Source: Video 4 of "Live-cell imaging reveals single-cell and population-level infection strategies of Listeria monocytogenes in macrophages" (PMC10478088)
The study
The authors use live-cell confocal microscopy, at single-bacterium resolution, to follow L. monocytogenes and mouse macrophages and record the fate of individual bacteria.

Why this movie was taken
It belongs to a two-colour experiment in which two or more bacteria can be followed in one host cell. RAW 264.7 macrophages (mouse cell line, brightfield, grey) were infected at the same time with two L. monocytogenes strains in the same wild-type background: Lm-GFP (green, constitutive GFP from the chromosome) and Lm-dsRed (red, constitutive DsRedExpress from a plasmid), mixed 1:1 at a combined multiplicity of infection of 5. The protocol is 45 min with bacteria, washing, then medium with gentamicin, which acts on bacteria outside cells; time 0 is the gentamicin addition. Single panel, merged channels. The printed clock runs from 0.0 to 5.2 h over 68 frames (about 4.7 min apart if evenly spaced). Scale bar 10 µm.

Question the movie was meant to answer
What happens over time to individual red and green bacteria associated with macrophages, and how do the fates of bacteria in the same host cell compare?

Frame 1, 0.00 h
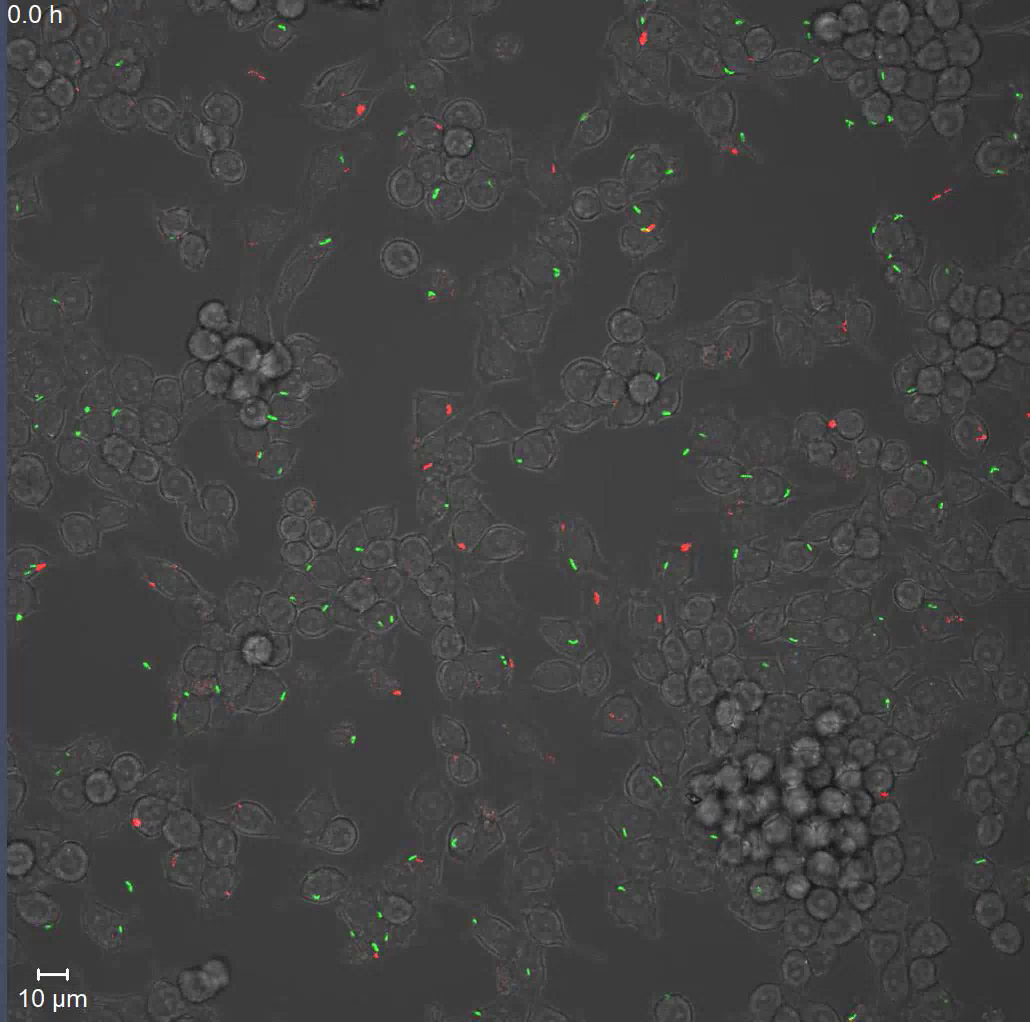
RAW 264.7 macrophages take up *Listeria* by phagocytosis, and each bacterium then faces an early contest. From other work, the vacuole acidifies and fuses with lysosomes to kill it, while listeriolysin O can perforate the membrane and free it into the cytosol. There it can divide roughly hourly and use ActA to build actin tails for movement and spread to neighbours. Gentamicin now limits growth outside cells, so later expansion should mainly come from sheltered bacteria. Two otherwise wild-type strains let the experiment ask whether bacteria sharing one host cell share one fate.

At this point infection is sparse and uneven: many macrophages have no visible bacteria, while others carry one or a few compact GFP or DsRed rods or small clusters, and some carry both strains close together. No cell is packed with progeny, as expected before much intracellular growth. A few rods lie on bare substrate, and a single merged plane cannot separate adherent from internalized bacteria. Some macrophages also contain faint, granular DsRed-channel signal without a clear rod outline, possibly bacteria already being degraded, though autofluorescence or out-of-focus bacteria could look similar. DsRed resists acid and proteolysis better than most GFPs, so loss of signal may not report death equally in the two strains.

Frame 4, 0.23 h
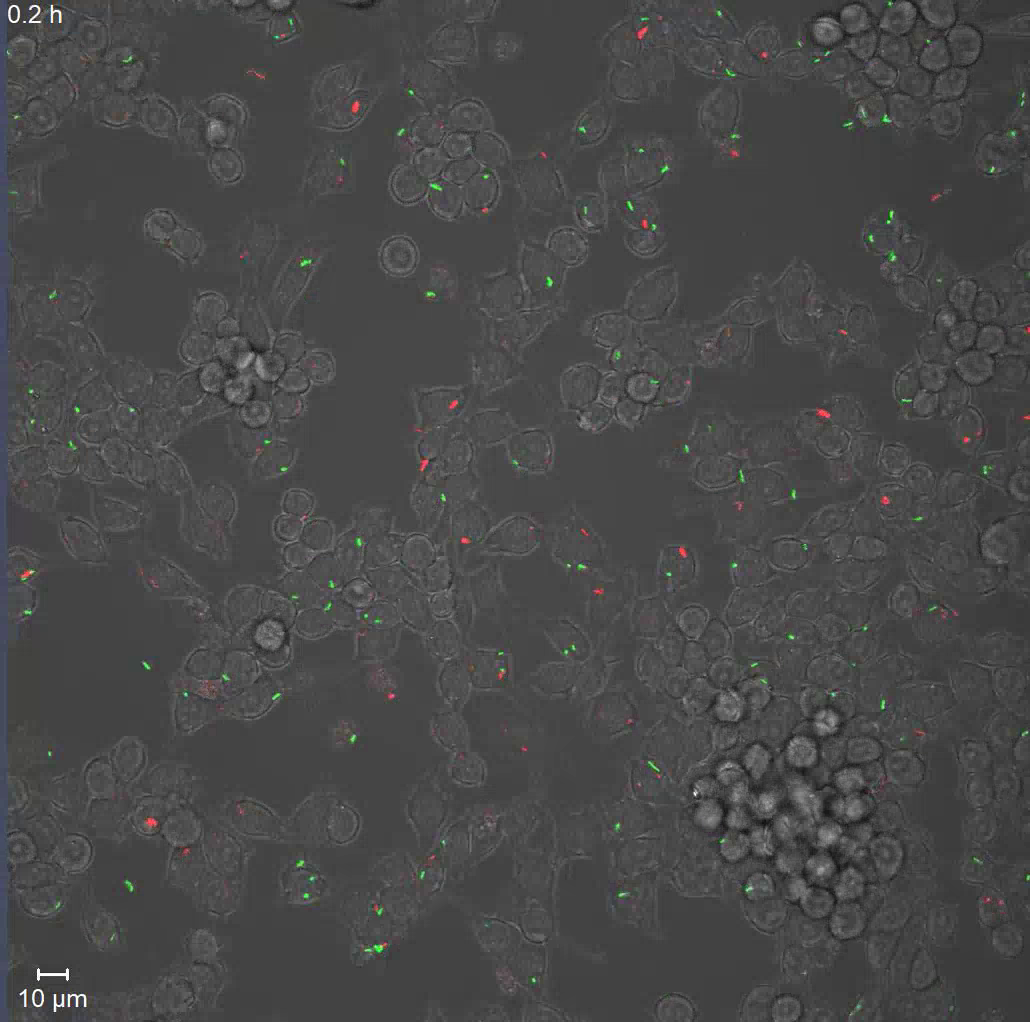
The bacteria still look to be in the early phase of uptake and vacuole fate, with no convincing expansion. Roughly ten minutes (printed clock 0.2 h) is short against a roughly hourly division. Macrophages shift and change shape, and most associated rods move with them, while several rods on bare substrate stay put, as expected if the former are bound to or inside hosts. One macrophage that had GFP rods around its rim now has several over its body, which would fit ongoing internalization or transport inward, though a rod lying on top would look the same.

In another macrophage, a bright DsRed cluster appears within about three minutes and persists, where little or no signal was seen before. That is too fast for growth and probably reflects movement into focus, so faint DsRed granules need not mean degradation.

A macrophage holding a large DsRed cluster and a GFP rod keeps both throughout; their fates have not yet visibly diverged.

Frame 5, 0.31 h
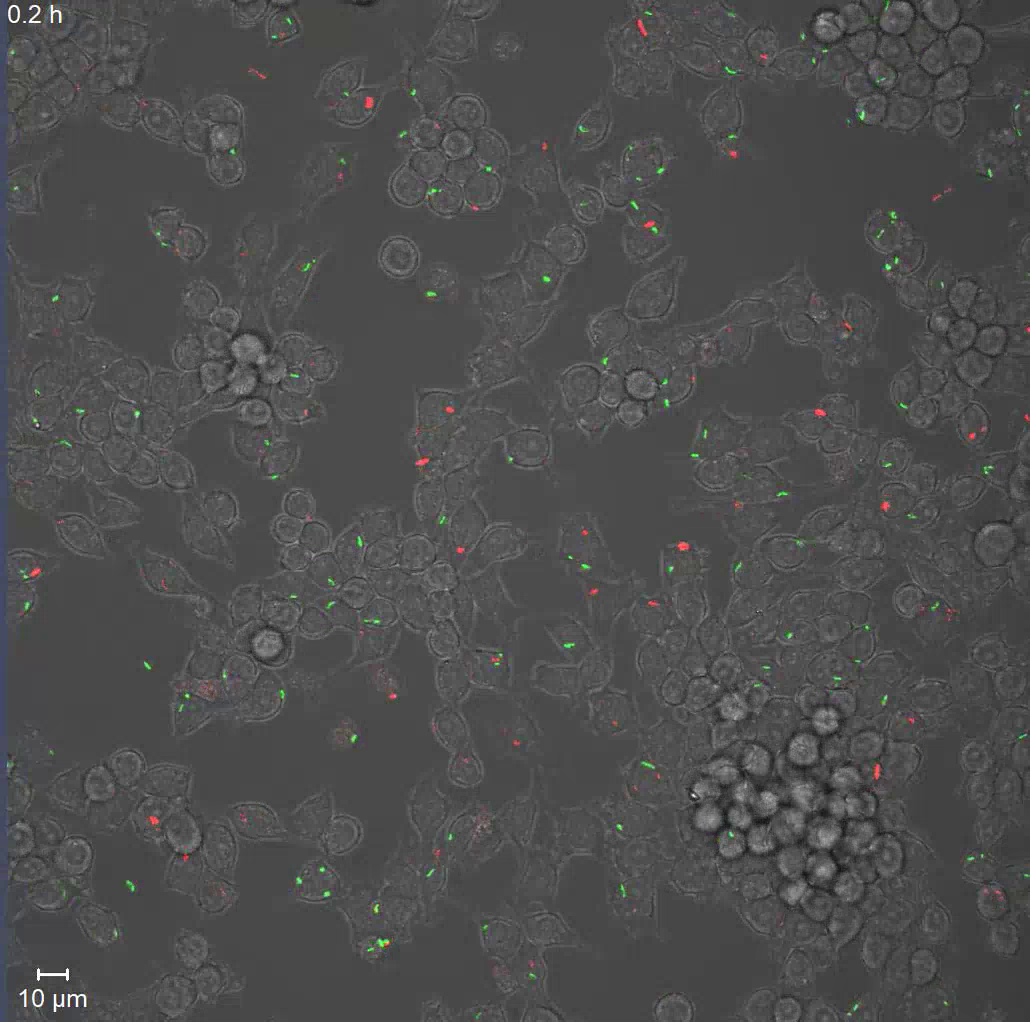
The bacteria are still in the early host-association phase: a few minutes is too short for a division cycle, and no macrophage shows a convincing gain in bacteria. Macrophages crawl and reshape, carrying their bacteria along. One keeps its GFP rods and its DsRed bacterium, although the DsRed rod now looks compact, probably because it has turned end-on rather than shrunk.

Mixed infections also persist. The macrophage with the large DsRed cluster and a GFP rod retains both, and in another cell DsRed and GFP bacteria stay tightly grouped while changing arrangement. They could share a vacuole or lie in neighbouring ones; without a membrane marker this cannot be settled.

Bright DsRed bacteria newly visible beside the piled, rounded macrophages, and GFP rods in a previously blank-looking pair, most likely moved into the focal plane, so macrophages without visible bacteria cannot be assumed uninfected.

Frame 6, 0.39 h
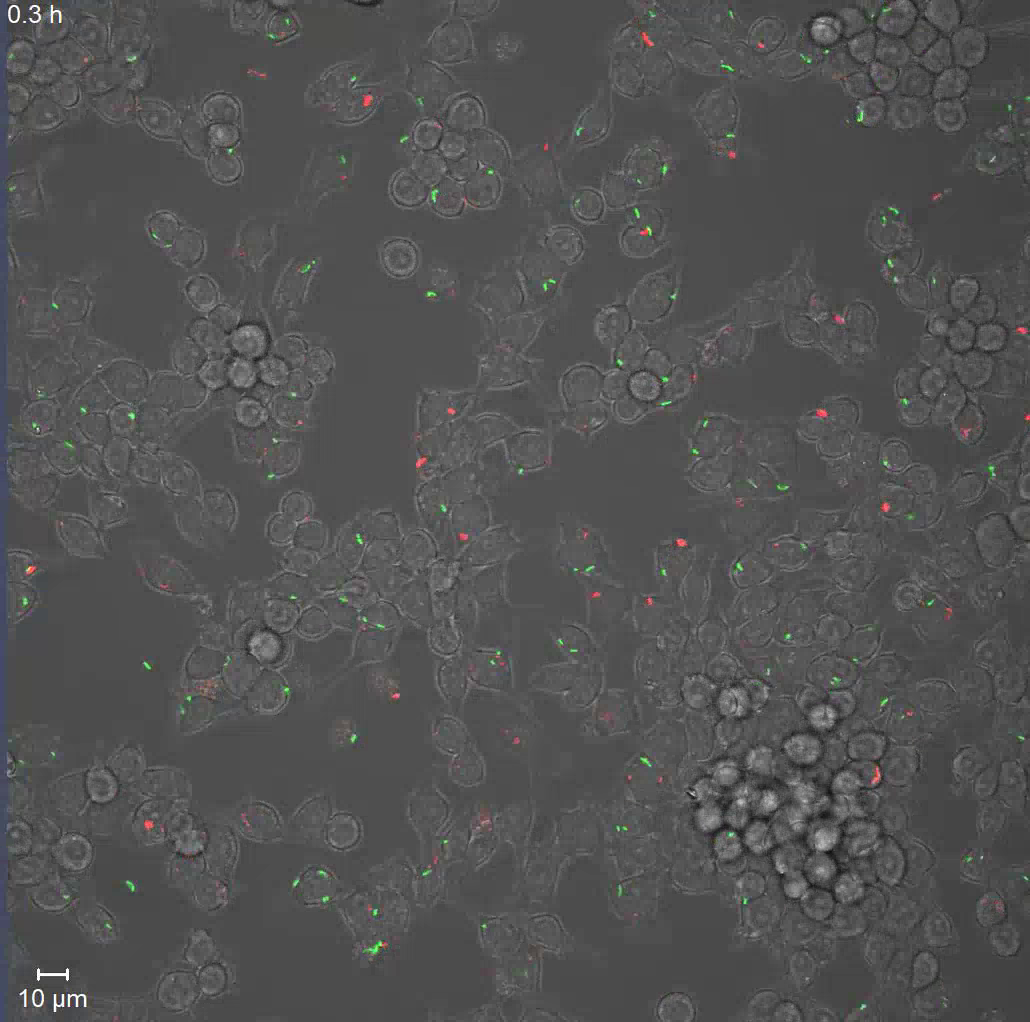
Some bacteria riding in the same macrophage are beginning to separate, though none has clearly multiplied. Near the centre of the field, one macrophage's compact GFP signal is now two distinct rods a few micrometres apart, and another's single GFP spot is now a pair. About three minutes on the printed clock cannot cover a whole division cycle, but it could catch daughters of an earlier division parting. Two neighbours moved apart by vacuole traffic or host reshaping, or a second rod entering focus, would look the same. If they are in vacuoles, the separated rods are now probably in different ones, or in one that has enlarged.

A nearby mixed infection also loosens: GFP rods and DsRed spots that were packed together now sit more spread out, with both strains still present. The macrophage with the large DsRed cluster likewise keeps its GFP rod. Neither strain shows a clear advantage, and no actin-driven movement is evident, so bacterial positions alone do not show escape into the cytosol.

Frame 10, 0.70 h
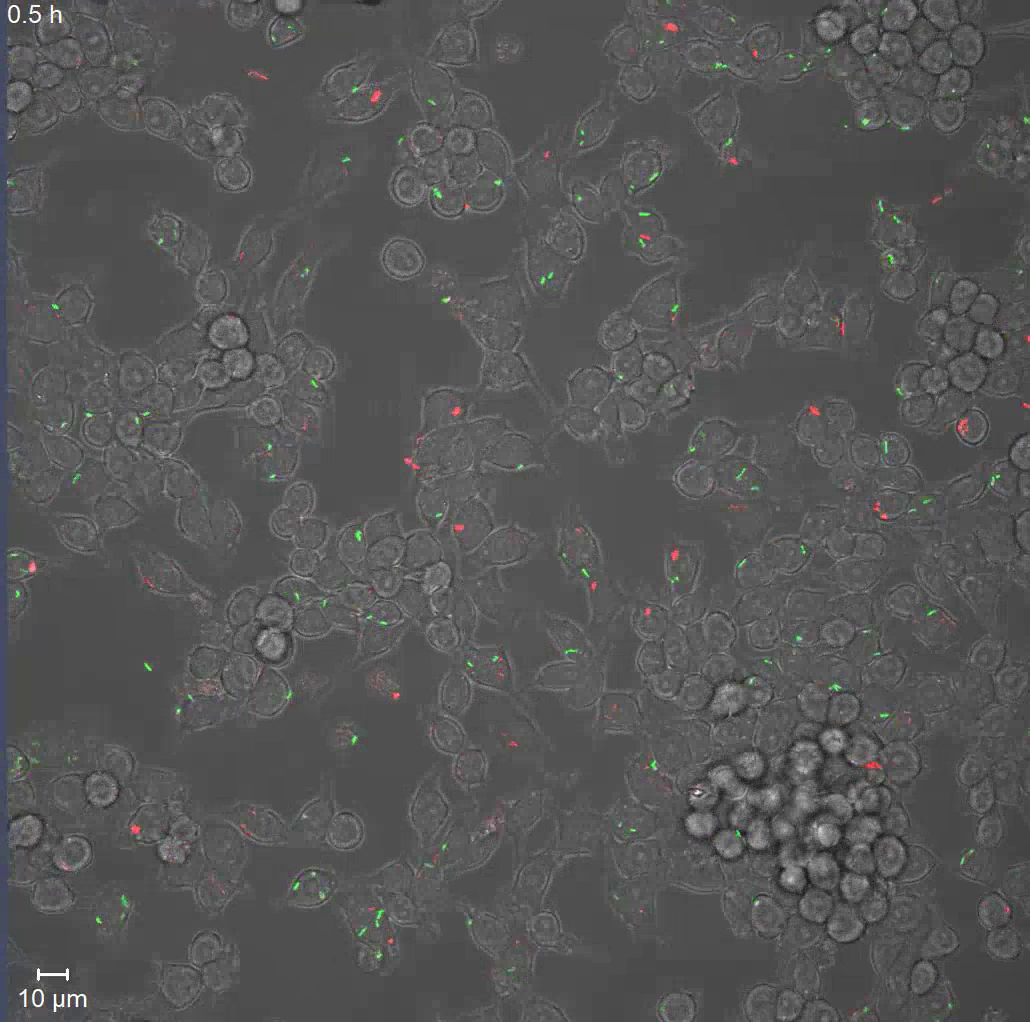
Macrophages are still collecting bacteria from the substrate after gentamicin was added, so infection is not fixed at time 0. Over about 0.2 h on the printed clock (0.5 h now), a macrophage in the lower left corner crawls up to a bent GFP rod or doublet that had lain alone on bare substrate, touches it, and by the end carries it inside its outline beside the GFP rods it already held. A rod taken up this late has already been exposed to gentamicin and may be dying.

In the mid-field macrophage with a DsRed cluster at one tip and a GFP rod beneath it, the cell margin now extends past the cluster. This fits ongoing engulfment or a crawling front; one focal plane cannot tell. A neighbour stretches a process that brings its GFP rods beside a DsRed bacterium previously just off its edge, so host movement can create mixed associations.

A nearby macrophage's separated GFP pair regroups compactly, then lies nearly end to end, so separation reveals neither division nor distinct vacuoles. In the lower mixed infection the strains spread further apart, yet both persist.

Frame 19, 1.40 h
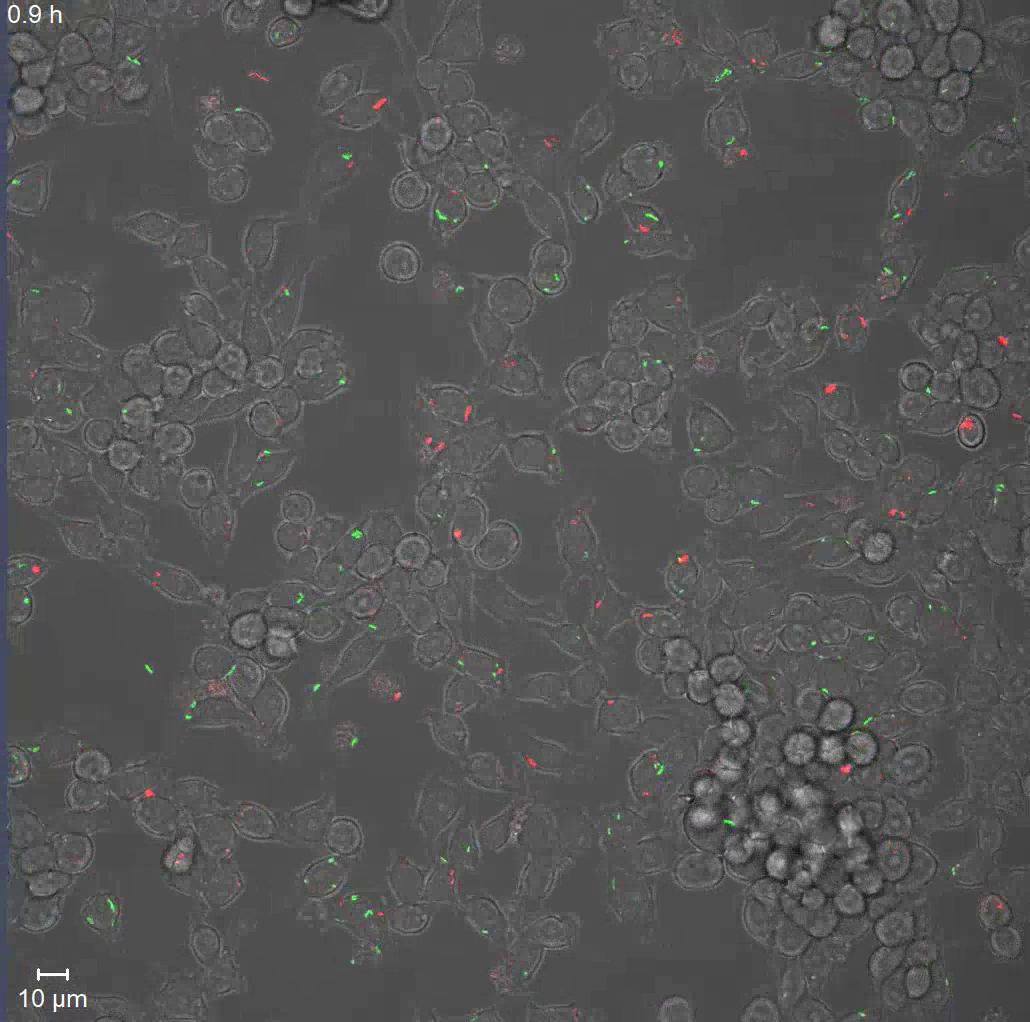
Macrophages go on gathering bacteria while GFP fades, and the fading cannot be read simply as killing. Late in this 0.4 h (printed clock now 0.9 h), an upper right macrophage that already carries several GFP rods reaches a pair of DsRed rods on bare substrate and picks up one, leaving the other in place. A mixed infection is thus assembled in view, after gentamicin.

One mid-field mixed infection keeps its large DsRed cluster while the GFP rods in the cell body fade, and a GFP spot then appears against the cluster. In a neighbour, the GFP rods stay beside the DsRed bacterium until late, then drop from view. Acid quenching or killing would dim GFP before DsRed, but the lone GFP rod outside cells also loses about a fifth of its peak brightness, close to the fall across the field. Bleaching or focus therefore explains much of the loss, and DsRed may only seem to outlast GFP.

The lone GFP rod stays single and fixed, consistent with gentamicin blocking growth outside cells. A macrophage beside the rounded pile shows a fuller GFP cluster, possibly early growth or rods newly in plane. No actin-driven movement is evident.

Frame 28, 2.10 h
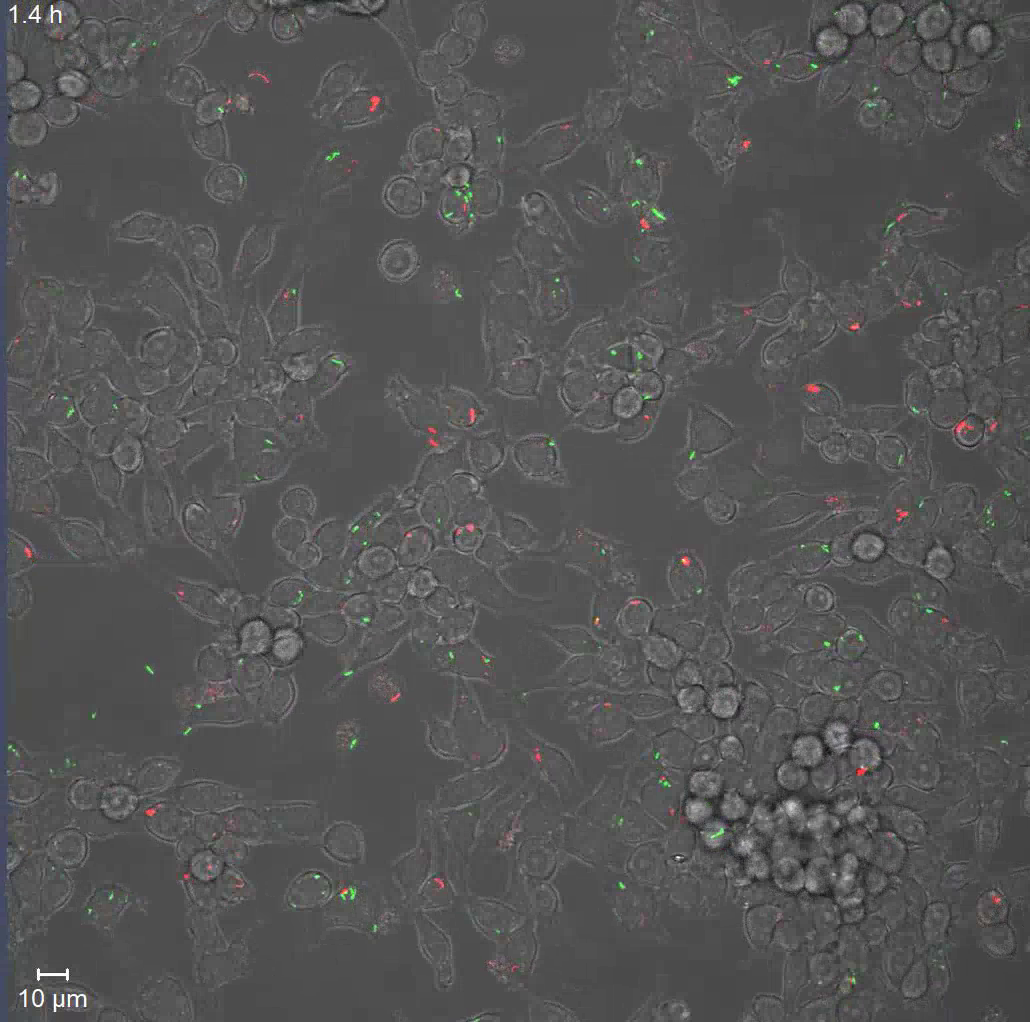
The surviving bacteria may be starting to grow, but macrophage-filling replication has not begun. At the edge of the rounded macrophage pile, a GFP rod lengthens, bends midway, and ends as a long, bright rod. It may be elongating toward division, though a rod tilting into the focal plane could mimic part of this.

In an upper mixed infection the host seems to be lost: the small macrophage around a thick GFP bundle and a DsRed cluster loses its outline within about three minutes, near 1.0 h on the printed clock. Both strains then sit together on a small granular patch between two intact macrophages. The cell may have died and shrunk, or crawled off leaving the bacteria. The GFP bundle was already thick before this, so it does not show growth.

A GFP spot is again visible in the body of the macrophage with the large DsRed cluster, weakening the idea that its GFP bacteria were being killed. Beside the pile, the fuller GFP cluster spreads into separate rods.

The lone GFP rod outside cells stays single. For about ten minutes a few other GFP rods cross the bare gap beside it in steps of several micrometres, probably loose bacteria drifting or carried on an unseen thin process. No actin-driven travel is evident.

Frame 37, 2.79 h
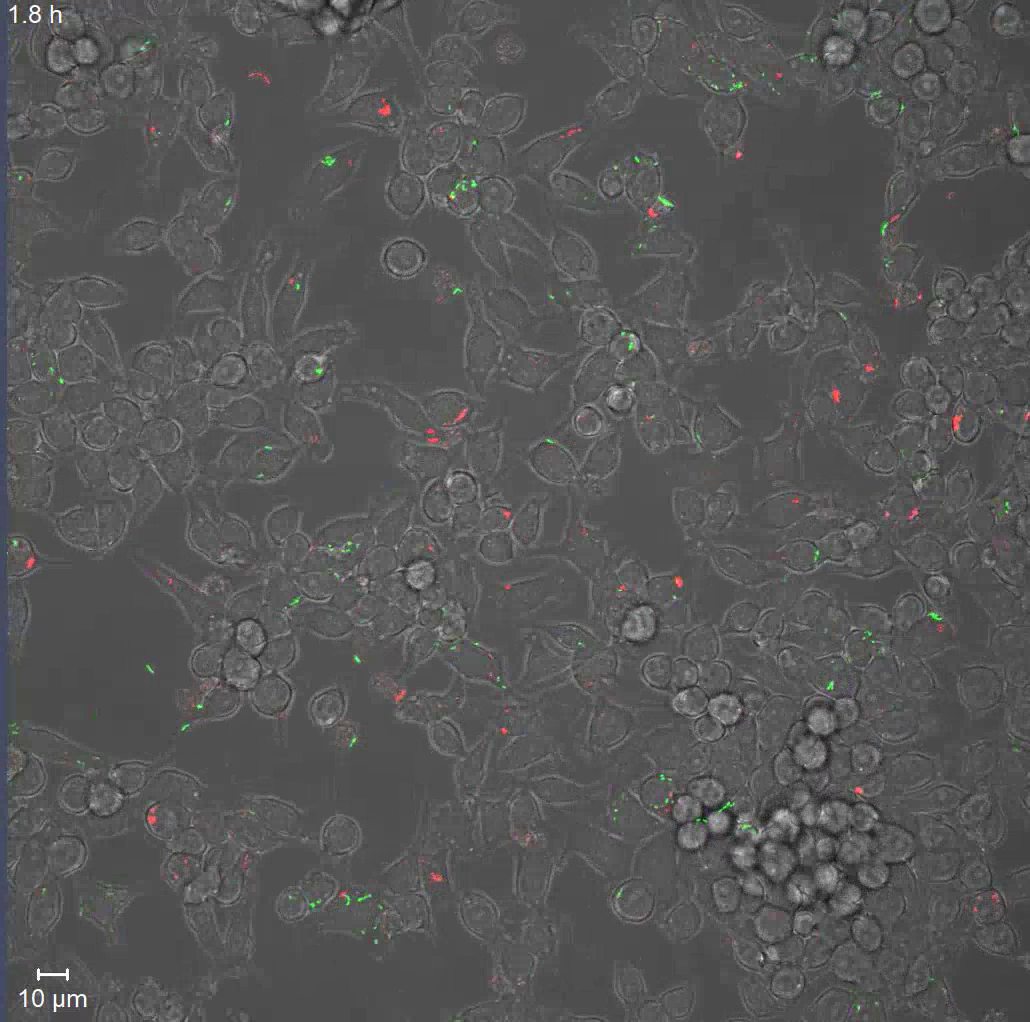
Some GFP bacteria now appear to be dividing. At the edge of the rounded macrophage pile, the long GFP rod becomes a kinked chain of several segments over the 0.4 h on the printed clock (now 1.8 h), supporting the earlier reading of elongation and division. Late on, a second GFP group shows deeper in the pile, too abruptly for growth alone; it probably moved into focus or split away. Just above the pile, one host's compact GFP group becomes a string of four or five spots, and in the host beneath it a short rod briefly bends into several parts. Growth favours cytosolic escape, since intact phagosomes usually restrain *Listeria*, but this is inferred.

In two other hosts, the lower mixed infection and one near the top, compact GFP groups spread into many separate rods or spots. Division followed by cytosolic movement could do this, as could host stretching; no actin-driven paths are resolved.

DsRed clusters persist beside GFP bacteria without clear expansion, although packed rods are hard to count. The lone GFP rod outside cells remains single. Left of the pile's lower edge, a macrophage with a GFP rod at its rim rounds up around a central plate-like band, as cells do in metaphase, so carrying a bacterium has not kept it out of mitosis.

